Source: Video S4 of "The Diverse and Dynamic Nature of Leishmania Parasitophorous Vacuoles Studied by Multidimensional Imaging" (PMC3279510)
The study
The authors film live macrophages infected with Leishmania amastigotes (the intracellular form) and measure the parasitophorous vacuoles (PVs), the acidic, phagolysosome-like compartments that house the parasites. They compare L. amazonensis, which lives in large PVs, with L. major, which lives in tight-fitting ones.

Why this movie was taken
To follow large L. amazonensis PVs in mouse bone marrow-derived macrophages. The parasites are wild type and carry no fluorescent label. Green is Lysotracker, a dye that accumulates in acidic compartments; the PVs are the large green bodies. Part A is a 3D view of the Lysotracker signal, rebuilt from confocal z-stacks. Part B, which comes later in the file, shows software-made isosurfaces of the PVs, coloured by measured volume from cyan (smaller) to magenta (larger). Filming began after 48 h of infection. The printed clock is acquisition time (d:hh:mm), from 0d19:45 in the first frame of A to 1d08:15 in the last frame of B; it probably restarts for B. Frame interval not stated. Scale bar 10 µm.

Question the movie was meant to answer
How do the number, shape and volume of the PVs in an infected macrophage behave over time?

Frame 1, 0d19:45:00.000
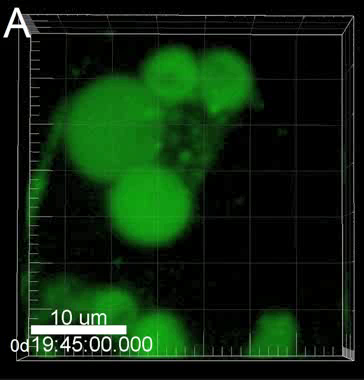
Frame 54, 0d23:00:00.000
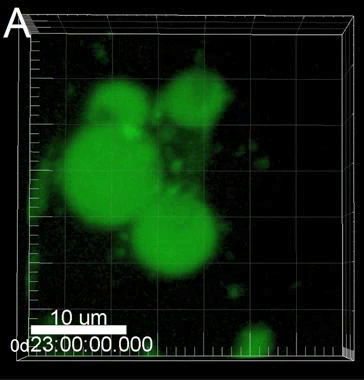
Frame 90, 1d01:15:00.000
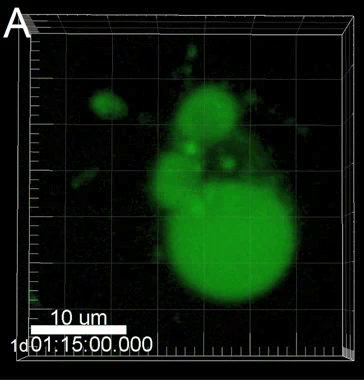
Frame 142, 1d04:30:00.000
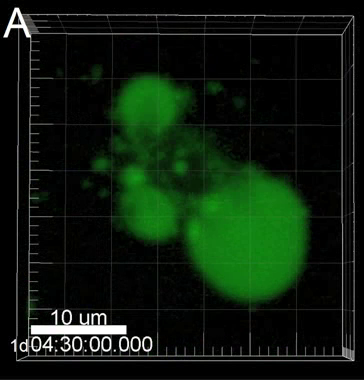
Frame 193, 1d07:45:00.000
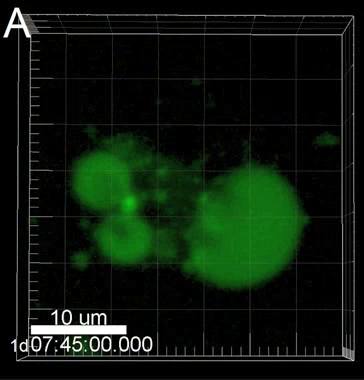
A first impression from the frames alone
Only one of two long-lived PV contacts goes on to fuse, abruptly. Seen: the two largest PVs touch from 0d19:45, are still separate at 23:45, and are one body by 1d00:00. In B the product jumps to the top of the volume scale. The largest PV also abuts a small PV over the same hours, with bright puncta at that junction, yet that pair later separates unfused. Known: homotypic and heterotypic fusion of L. amazonensis PVs has been described. Inference: contact is not limiting. A partner-specific priming step (tethers, SNAREs, membrane tension, PV age or size) could decide which contact fuses, and large-large pairing may be favoured. This is a single event.

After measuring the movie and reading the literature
Touching parasite vacuoles: one pair fuses, another doesn't
In one infected immune cell, the two biggest parasite-holding compartments touched for at least four hours and then merged within 15 minutes, while a small one that appeared to touch the biggest for longer never merged; the paper already shows the merger, and touching for hours with or without merging was already known for these compartments.

First, the limits. This is one fusion among three pairs that appear to touch, in one cell. True membrane contact of the small vacuole cannot be tested without raw slices, and no other movie opened is from the same stage of infection.

The Leishmania amazonensis vacuoles behave as the first reader described. The two largest lie together from the first frame, are still two-lobed at 0d23:45, and are one body at the next 15-minute sample; the outline ratio falls from 1.96 to 1.08. The isosurfaces agree, and the volume gained is about that of the smaller partner. A third, small vacuole stays against the largest at least 5.5 hours, longer than the fusing pair was seen to touch. Its junction signal then falls to between a third and a half of its lumen, with a partial return around 06:00. It never fuses. The two small vacuoles also touch at times without fusing.

That contact is not enough for prompt fusion is therefore seen. Why one pair fused is not. Projected contact widths of the fusing and non-fusing pairs overlap (means about 4.8 and 4.3 um), so width does not separate them. In Video S2 the two largest vacuoles remain a lobed chain for about 22 hours, where a fused body would round up quickly; in Video S3 seven vacuoles stay seven for over five hours. Both films began 2 hours after infection, when the authors say fusion is rare, so they are weak controls. Against pure chance, both 48-hour cells of Fig. 3E fuse their two largest vacuoles; against a size rule, in Fig. 3D smaller ones fuse and the largest does not. A low fusion rate per docked pair is my preferred reading, at about even odds. Size, priming and projection remain open.

The paper already presents this event: the legend says that two of four fuse, Fig. 3B-C shows it, and Fig. 3E right appears to plot this cell with two vacuoles flat and unfused. It also speaks of selective fusion. A 2010 paper summarises phagosomes in contact with these vacuoles for hours before a fusion lasting minutes, and same-species vacuoles that touched early but fused only when spacious; it shows L. major amastigote vacuoles adhering without fusing. What remains is one side-by-side contrast within a cell.

The fusing partner rolled about 55 degrees around the largest vacuole in the hour before fusion. This is a single event and may only reflect cell movement.

I judge it a true but ordinary example of known behaviour, useful mainly as a reason to score contact time and outcome across many cells.

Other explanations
1. Larger PV size or contact area raises the fusion rate. For: 2 of 2 cells at 48 h in Fig. 3E fuse their two largest PVs (one is probably this cell). Against: Fig. 3D, b and d (about 170 and 115 um3) fuse, later with c, while the largest, a, does not; S2's largest pair does not fuse (stage caveat); projected contact widths overlap. About 27%.
2. Partner-specific priming (tethers, SNAREs, PV age). For: in earlier work contacting LAMP1-positive PVs fused only once both were spacious, and L. major amastigote PVs adhere without fusing. Against: no marker in this movie; one event. About 13%.
3. The a-c contact is only overlap in projection. For: c hidden behind a in part B; a-c width falls to 0 at the high threshold in 2 of 17 samples; a 2010 paper warns that PVs lying underneath can mimic fusion. Against: a and c stay adjacent for hours while moving; in the Fig. 3E left cell a and c show mirrored volume jumps, as if the software split touching bodies (inference, different cell). About 9%.
4. Splice, display or segmentation artefact. Rejected: parts A and B agree and volume is roughly conserved. About 1%.

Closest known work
Nearest: PMC2998430 (opened). Its introduction cites zymosan phagosomes in contact with L. amazonensis PVs for several hours before a fusion lasting minutes, and L. amazonensis PVs contacting at 2 h but fusing only by 12 h when both were spacious; its own data show L. major amastigote PVs adhering without fusing. Same: contact is not limiting, fusion is abrupt, state matters. Left as new: only that two PVs touching the same large PV in one cell had different outcomes, once.
PMC3279510 (source, opened): same event, without the contact comparison.
PMC6594656 (opened by keyword): ATP6V0d2, cholesterol and PV enlargement; no contact scoring in passages read.
PMC3750546 (opened by keyword): Chlamydia inclusions fuse after clustering; proximity needed; different organism.
PMC4200421 (not opened, abstract): tethering as a distinct step in vacuole fusion.

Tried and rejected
Pre-fusion lumen exchange: a's lumen signal rises 129 -> 151 and meets b's (159 -> 151) by 22:15. Rejected as evidence: uncalibrated rendered projection; b falls only slightly. Lead only.
Large-large pairing as a rule: weakened by Fig. 3D and by S2 (stage caveat), but supported by 2 of 2 cells in Fig. 3E.
Contact width as the cause: not separated, ranges overlap; a-b was widest (5.5-6.2 um) at 23:00-23:30 but back to 4.3 um at 23:45, just before fusion.
Puncta as failed fusion sites: could be a lysosome overlapping in projection.
Fit failures: automatic tracking lost c after 1d01:15, discarded and refitted from hand seeds; frame 86 circle still poor; c's fitted radius is unstable (2.2-3.2 um), so its volume is not used.

